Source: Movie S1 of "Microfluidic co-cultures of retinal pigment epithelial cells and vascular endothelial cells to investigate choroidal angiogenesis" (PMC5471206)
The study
The authors build a two-channel PDMS chip, with an upper and a lower channel separated by a thin porous membrane, as a simplified model of the back of the eye. They study retinal pigment epithelial cells (ARPE-19) and human umbilical vein endothelial cells (HUVEC), alone and together.

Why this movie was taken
It is part of the characterisation of HUVEC cultured alone, without ARPE-19. HUVEC were seeded on the lower side of the fibronectin-coated membrane (6.5 µm thick, pore diameter 10 µm), and the upper channel was perfused with 50 pg/ml VEGF-A165 at 50 µl/h. Single greyscale panel, transmitted light, no fluorescent marker, x100 magnification in a culture monitoring system. The regularly spaced small rings are the membrane pores; the long lines at the sides are not labelled. These experiments were recorded for 24 h; the frame interval and the exact span of this film are not given. Played at 6 frames per second; many frames are repeats. No clock or scale bar.

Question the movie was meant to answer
How do HUVEC on one side of a porous membrane behave over time when VEGF is supplied on the other side?

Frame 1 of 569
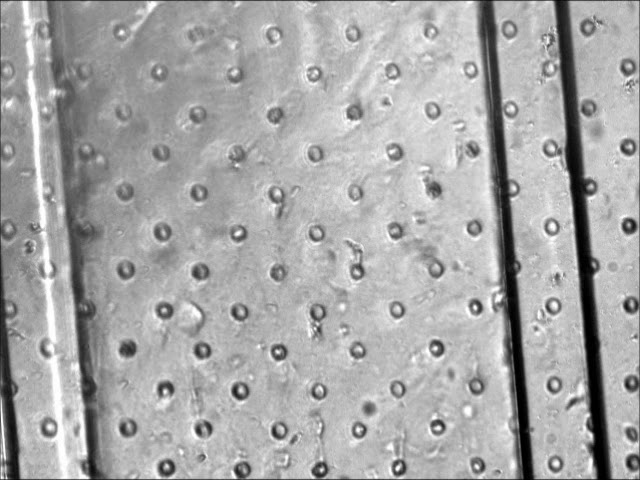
Human umbilical vein endothelial cells are growing on the underside of a thin porous membrane, a stand-in for choroidal vessel cells lying beneath Bruch's membrane. Here they have no epithelial partner. Their integrins grip the fibronectin coat, and cell-cell junctions normally join them into a thin sheet that still crawls and rearranges. VEGF-A165 flows through the upper channel and can reach them through the pores. In other work, VEGF acting through VEGFR2 drives endothelial migration, survival, proliferation and junction loosening. The experiment asks whether the cells stay on their own side or move toward the source; at 10 µm, the pores are wide enough for a deformable cell to squeeze through.

At this point the cells appear well spread and so flat that they give little phase contrast: faint, oblique streaks between the pores suggest elongated cell bodies, but individual borders, and therefore confluence, cannot be judged. A few small refractile bodies may be rounded cells or debris. Several pores look dark or filled, some with material beside them, which could mean cell processes entering, trapped debris or focus differences. The long lines are probably channel walls. One still frame cannot show migration or a VEGF response.

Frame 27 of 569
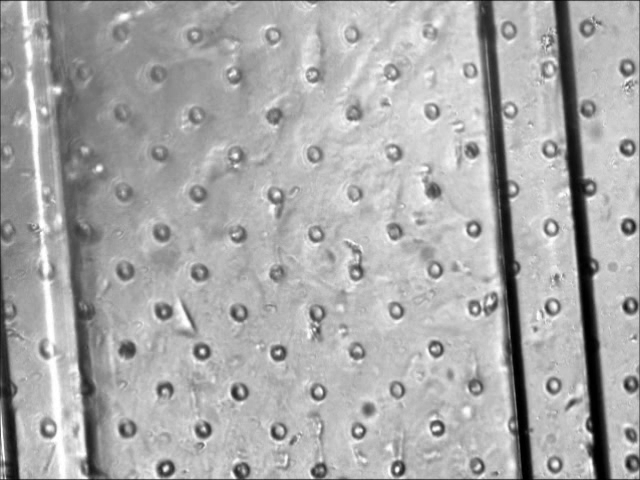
The endothelial cells are alive and remodelling in place, with their pore grid as a fixed reference. The clearest change is in a thick, teardrop-shaped profile beside a pore in the lower part of the channel: over the interval its broad, rounded side draws in steadily until it is a narrow, pointed spindle, while staying near the same pore. This is probably a cell polarising, with actomyosin contraction pulling in its flanks as adhesions to fibronectin hold its ends. A small gap in the sheet being closed by its neighbours could look similar.

Near the right-hand wall, a refractile body extends or shifts toward the adjacent pore, and faint oblique ridges in the upper half change and sharpen, consistent with cell edges ruffling and sliding past each other. This supports a spread, motile endothelial layer, though full confluence remains unproven. No cell visibly crosses a pore, and without a VEGF-free comparison this movement cannot be attributed to VEGF.

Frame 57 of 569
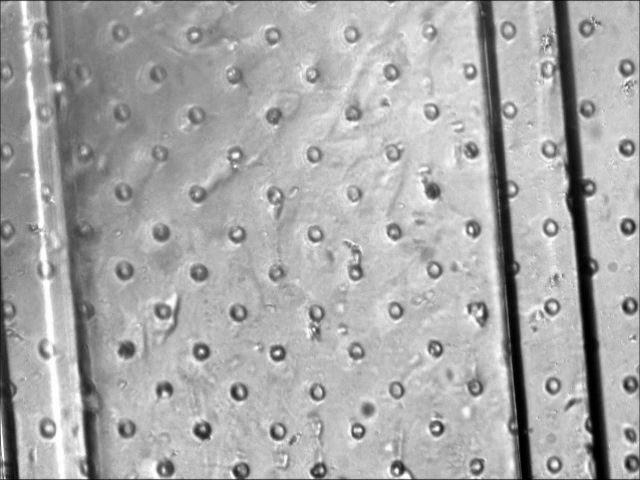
The endothelial cells repeatedly change shape and engage the pores, using the rims as places to attach or turn. The spindle cell in the lower left shortens and bends toward its neighbouring pore, curls around the rim as a thick crescent, then stretches into a thinner, irregular shape beside it. This favours a crawling cell over the closing gap I suggested earlier. Another cell, higher up, condenses into a thick, refractile bar spanning two pores, then flattens again while still bridging them, probably through a cycle of actomyosin contraction and respreading. By the right-hand wall, the refractile body moves onto the pore rim and stays there.

Rims could attract protrusions because their edges guide adhesion, or because VEGF enters there; this film alone cannot separate the two. Contact is not passage: transmitted light does not show whether any process has entered a pore, and no cell visibly crosses. The oblique ridges above keep shifting, so the surrounding layer also remains mobile.

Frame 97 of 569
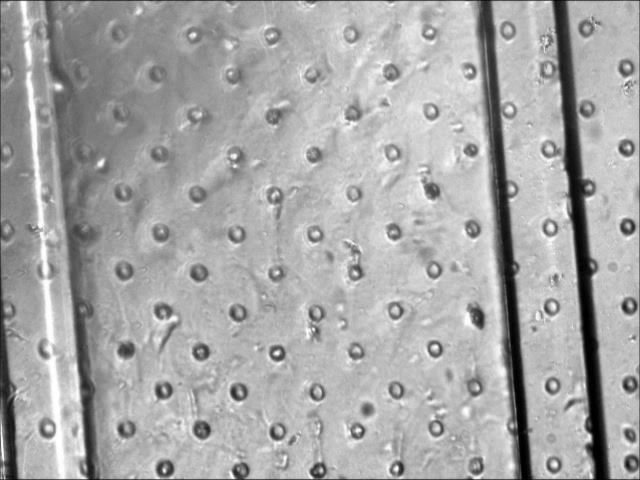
The endothelial layer keeps remodelling, but its cells now diverge: most stay flat while one compacts over a pore. By the right-hand wall, the refractile body on the pore rim loses its bright, lobed outline and becomes a dense, dark mass about midway through the interval, then stays that way. It may be contracting, with its material drawn partly into the opening, or it may be rounding up and dying. A change of focal height could also darken it, so this is a candidate for pore entry, not proof of crossing.

The lower-left spindle cell slides off the side of its pore, thins, then thickens again just below the rim, still touching it, as expected of a cell remaking its adhesions while it crawls. The cell bridging two pores higher up keeps the low, broad ridge left after its contraction, and the oblique ridges above shift without fading, so that part of the layer stays spread but mobile. A small refractile body appears near the left wall, perhaps a rounded cell. About half the pore openings in the channel change in brightness, while those beyond the right-hand wall stay steady, so cells are probably sliding over or probing them; there is no mass movement toward the VEGF side.

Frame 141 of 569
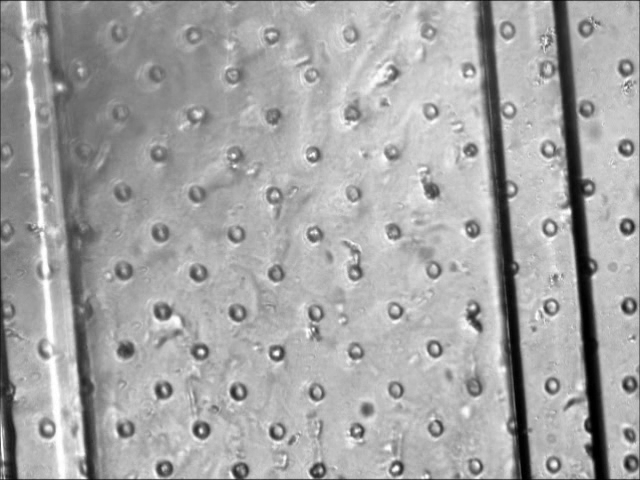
An endothelial cell on the far right-hand wall probably divides. Early on it swells into a smooth, bright dome wider than a pore; about midway it shows two bright lobes, and by the next image it has flattened. Rounding, splitting and respreading in that order fit mitosis, although the wall hides part of the cell.

The compact endothelial cell by the nearer right-hand wall now looks more like a cell under stress than one crossing. It stays dense for the first half of the interval, then abruptly breaks up into a cluster of small lobes, uncovering its pore rim, and finally condenses into a dark, narrower mass just below that rim. Lobing followed by shrinkage suggests membrane blebbing, probably from cortical contraction in a dying or poorly attached cell, although blebs can also drive movement. This weakens my earlier suggestion of pore entry.

The lower-left cell spreads from a spindle into a broad shape with several points while still touching its pore, as if extending competing protrusions. Late on, another cell in the upper right thickens along a pore amid oblique ridges, probably by contracting. The small body near the left wall fades, leaving a faint ridge, so it may have respread or detached. No transfer across the membrane is visible.

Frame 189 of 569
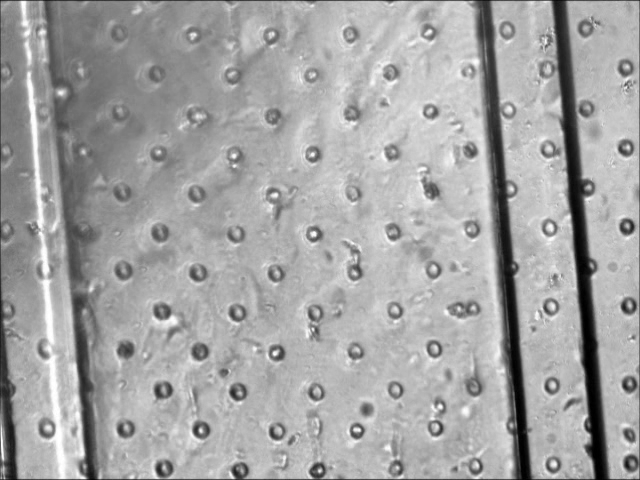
The compact endothelial cell by the right-hand wall is mobile but stays tethered to its pore. It moves from below the rim onto it, alternates between lobed and dense, then swings fairly abruptly to the opposite side from the wall, uncovering an open pore while still touching it. Repeated blebbing with a change of position fits contractile, amoeboid-like movement on a weak adhesion, so the death I favoured earlier is less certain; a dying cell being pushed by flow or neighbours could look similar. The open pore again argues against passage.

The cell thickened along the upper-right pore flattens and frees its rim, as expected of contraction followed by respreading. The lower-left cell loses much of its broad, pointed outline late on, leaving a smaller refractile patch at its pore. Meanwhile, a process beside a central pore thickens into a dark, branched shape, probably by contraction. Cells thus continue to take turns compacting and flattening, without visible transfer toward VEGF.

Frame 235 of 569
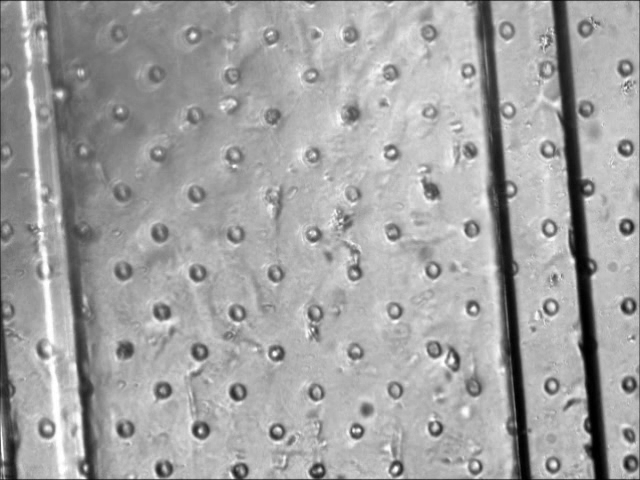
The compact endothelial cell by the right-hand wall breaks free of its pore, so my "tethered" description no longer holds. Early on it moves quickly to the next pore, away from the wall, uncovering its old rim. There it slows and alternates between dense and crescent-shaped while sliding around the rim. A stop at a second rim fits weakly adherent, contractile crawling with re-attachment, though a loose cell carried by flow could also lodge there.

In the upper right, a cell process breaks into bright beads, gathers into a ring-shaped body at a pore, wraps its rim and then leaves the opening uniformly dark to the end. A retracting cell drawn into the pore would do this, as would one heaped over it, so this is a new candidate for entry. Lower on the left, a refractile body briefly stands on a pore that darkens, then both changes vanish within a few images.

Higher up on the left, another refractile body leaves its pore and travels into the space between pores. Near the channel's centre, a jagged, lobed cluster appears abruptly and then compacts into granules, suggesting a cell retracting and blebbing, possibly dying, or debris settling. The branched process nearby thins and extends a fine tail, probably by respreading.

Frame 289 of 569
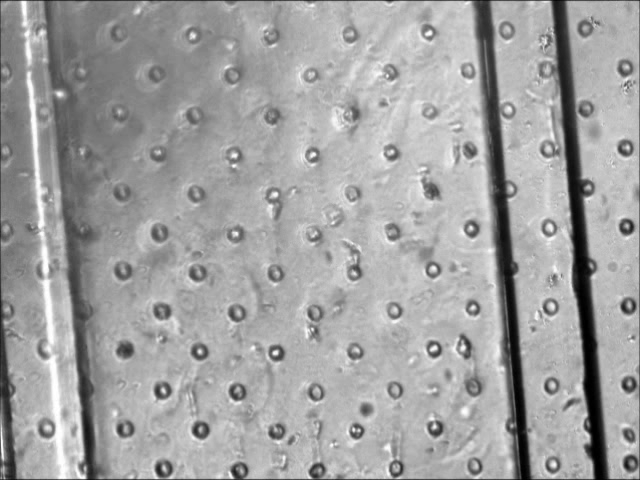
An endothelial cell emerges beside a pore that had been filled. In the upper right, the opening that darkened earlier stays dark at first; bright lobes then push out on the far side of the rim from where the body arrived, spread and flatten by about midway, and the opening lightens. A cell squeezing into the pore, or through it, and respreading would look like this, so it is the best candidate for passage so far. A cell climbing over the rim would look similar, because this view cannot separate the two faces. A pale crescent forms late at the same rim.

The compact cell rides up beside its second pore, then pulls off about midway and drifts back toward the wall. The pore it leaves has a smaller, brighter opening than before, so some material may remain in or over it. A faint strand toward the pore below may be a retraction fibre. This body has never flattened like its neighbours; it may crawl weakly attached, or be a dying cell or remnant carried by flow or by the cells around it, since endothelial cells can internalise apoptotic debris (PMC4859537).

The refractile body in the upper left reaches another rim, shifts around it and vanishes between two images, more like loose debris leaving than a cell flattening. The central granular cluster becomes a pale, rounded outline, which suits a respreading cell, although a swollen, dying one could look similar.

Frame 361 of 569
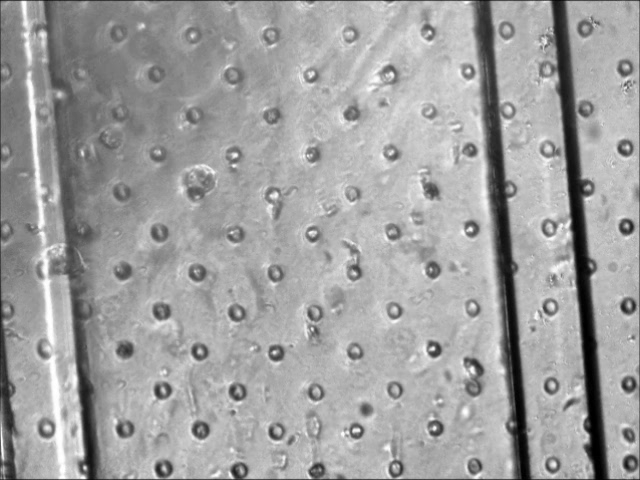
Some endothelial cells now round up strongly, the most marked change so far. Late in the interval, large granular bodies, wider than a pore, appear in the upper left: one is beside a pore shortly before the end, and by the end a swollen, sharply outlined body overlaps that row and a fainter one lies above it. At the left wall, small granules gather first, then a domed body replaces them. Such rounding means lost adhesion and raised cortical tension, as in mitosis or in a blebbing, dying cell. No division is visible yet, but a dark patch deepens beside the swollen body's pore for several images before it appears, which favours a resident cell over one floating in.

Lower on the left wall, a cell stretches a triangular arm toward a pore and then draws it back, so cells also crawl on the walls.

The compact cell by the right-hand wall moves quickly to the pore below and stops at its upper rim. It travels along the line of its earlier strand, so that was more probably a leading protrusion than a retraction fibre. The lobes beside the central pore narrow to a wedge and vanish, while a ridged fan rises at its upper-right neighbour. No crossing is evident.

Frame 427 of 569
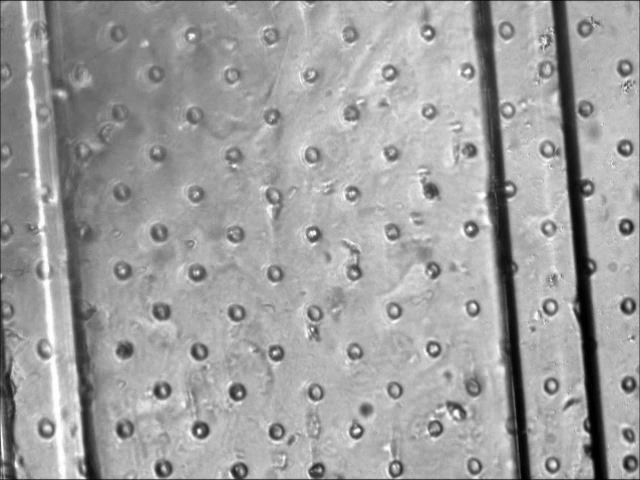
Two endothelial cells divide early in this interval, so the swollen granular bodies were resident cells in mitosis rather than debris. The domed one at the left wall splits into two lobes separated by a dark cleft. Soon afterwards the one over the upper-left pore, now smooth, elongates and pinches into two rounded daughters. An actomyosin ring presumably cut them apart. Both pairs are out of view by the next image, most likely because the daughters re-adhere and flatten. Each cell stayed in place for several images, whereas loose bodies elsewhere pass in one or two. The fainter granular body above does not divide: it shrinks to a crescent beside its pore and remains unresolved.

The compact cell beside the right-hand wall slides over its third pore, stretches away from the wall, gathers on the far side, then pulls off and moves toward the next pore. This stretch-then-follow sequence suits active crawling, though neighbouring cells could also drag it. The rim is again left uncovered.

The ridged fan in the upper right flattens, freeing its pore. Late on, a pale, sharp-edged sheet appears beside a right-central pore, probably a lamellipodium. Bulges shifting along the dark lines suggest other cells crawling on the walls.

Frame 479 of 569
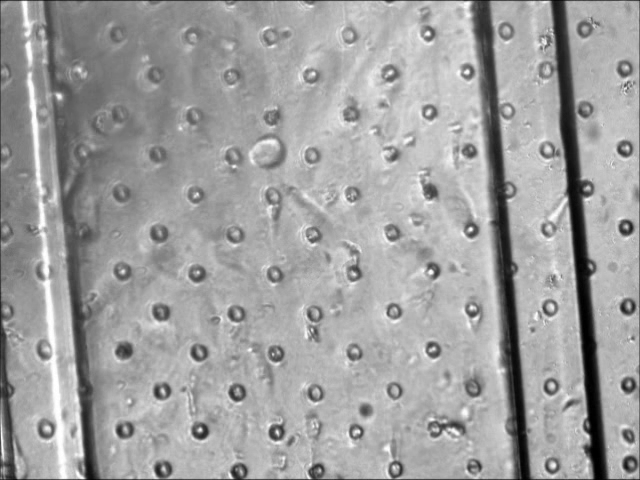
An endothelial cell in the upper middle of the channel rounds up, possibly to divide. Faint ridges gather there first, then an oval, ridged body rises late between pores and quickly becomes a smooth disc wider than a pore. Loss of flat adhesion with rising cortical tension would produce this, and the smooth, unblebbed outline fits mitotic entry better than death, as in the cells that divided earlier. No chromosome plate or daughter pair is visible, and a drifting cell remains possible, though the preceding ridges favour a local one.

A cell on the right-hand wall sends an arm to a neighbouring pore and holds both as a taut bridge. The bridge then thins to a stub while a thin fan spreads on the membrane beside that pore, so the cell is probably moving from wall to membrane. Later a pointed process appears at the pore below, and a straight spindle links the other dark wall to a pore. Walls and membrane thus seem to share one crawling population.

The compact cell stretches to its next pore, then gathers into two dense lobes at the rim, again stretch-then-follow. The right-central lamellipodium retracts, leaving feathery traces. No cell visibly crosses.

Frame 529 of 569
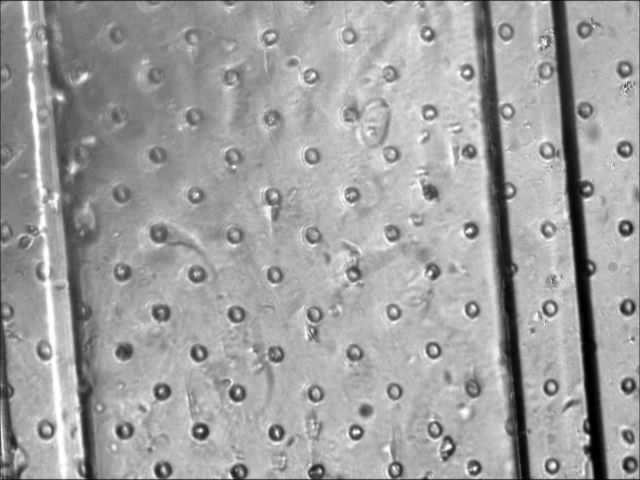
An endothelial cell completes division, confirming the mitotic entry I suspected: the smooth disc in the upper middle becomes two touching, rounded daughters early on. An actomyosin ring presumably pinched them apart. By the next image both have lost their bright outlines, most likely by re-adhering and flattening into the layer, the same course as the earlier divisions. VEGF raises HUVEC proliferation at 25 ng/ml (PMC7217938), but that is 500 times the dose here, and without a control these divisions cannot be credited to it.

The fan that spread from the right-hand wall lets go of its pore and slides farther onto the membrane, so that cell did change surfaces. Late on, a paler oval body with internal granules appears beside an upper-right pore, perhaps another cell rounding up or a drifting one. Near the left, a curved ridge lengthens from a pore, probably a cell edge or process extending, while the spindle at the far dark wall withdraws. The compact cell pivots below its pore and gathers into one mass, leaving the rim uncovered again. No crossing is visible.

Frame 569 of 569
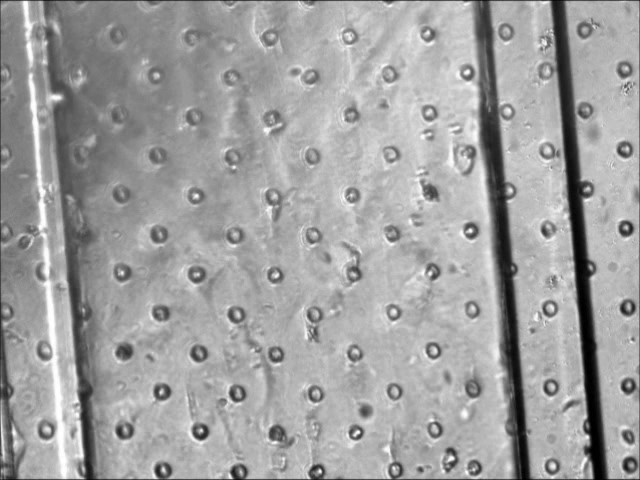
A second endothelial cell on the open membrane divides beside the upper-right pore. Its oval body first sharpens, then becomes two bright, rounded lobes separated by a dark cleft, and both flatten soon afterwards until almost invisible. Pinching followed by respreading in place rules against the drifting cell I had considered.

A lower-central pore turns dark abruptly and stays dark, and at the very end a sharply edged body bulges over its rim. Material is therefore in or over that opening, a second good candidate for entry, though its depth cannot be read.

The curved cell near the left stretches into a spindle past both sides of its pore, then thins and fades. Late on, a rounded outline swells below a pore at the right-hand wall, and a thin sheet draws in to an upper-central rim as bright lobes that shift beneath it, probably by new contractions. The compact cell moves toward the next pore early on and then stays. The film ends with endothelial cells crawling, contracting and dividing, and with possible pore entry but no demonstrable crossing toward VEGF.

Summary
The HUVEC hold fibronectin through integrins and move by protruding, re-adhering and contracting with actomyosin; VEGF can reach them through the pores. No clock is given, so times are frame numbers. From frames 1–97, thin, spread cells shift as faint ridges while a few thicken into spindles, crescents or bars at pore rims. From about frame 97, one compact body by the right-hand wall alternates between dense and lobed shapes. It leaves its first pore before frame 235, reverses toward the wall by 289, and by 569 lies about four staggered pore rows along the channel; it never flattens. In the upper right, a retracting process gathers at a pore, leaves it dark (213–240), and lobes emerge on the other side by 255. Cells also crawl on the walls, and one moves from wall to membrane (439–505). Cells round up, pinch into two and flatten at the left wall (369), in the upper left (375), upper middle (487) and upper right (538), and probably at the far right-hand wall (120).

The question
This movie answers the question partly. With VEGF supplied across the membrane, HUVEC remain a dynamic population that crawls, contracts, respreads and divides, at least four times and probably five. The openings of about four in five channel pores change clearly during the film, against two of nine beyond the right-hand wall, so cells cover or probe most pores. The authors' legend describes HUVEC migrating through the membrane. The best candidates here are the upper-right pore (213–258) and the lower-central pore (544–569), but a single transmitted-light plane cannot separate the two faces, so crossing is not demonstrated and no mass movement toward VEGF is seen. Confluence remains uncertain. VEGF raises HUVEC proliferation at 25 ng/ml (PMC7217938), 500 times the dose here; without a VEGF-free control none of this behaviour can be attributed to VEGF.

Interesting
First, mobile cells often pause, bend or turn at pore rims (57, 235, 427). Rims may guide adhesion, or local VEGF may hold cells there. I am fairly sure of the contacts, but not that they exceed chance. Compare dwell times on open, blocked and pore-free membranes, with and without VEGF, while imaging paxillin and actin.

Second, the compact body blebs repeatedly yet travels along the channel (97–569), including a reversal, and covers only about half the area of a rounded dividing cell. It could be a cell migrating with low adhesion, or a dying cell or remnant moved by flow or by the cells around it; I cannot choose. Stop or reverse flow, inhibit ROCK, and add nuclear, viability and annexin V reporters.

Third, some pores fill and then release a body at the rim (upper right, 213–258; lower centre, 544–569). This may be entry, full passage or a cell heaped over the opening; my confidence in entry is moderate, in passage low. Confocal stacks of membrane-labelled cells, with VE-cadherin and nuclear markers, would distinguish probing, plugging and true crossing.

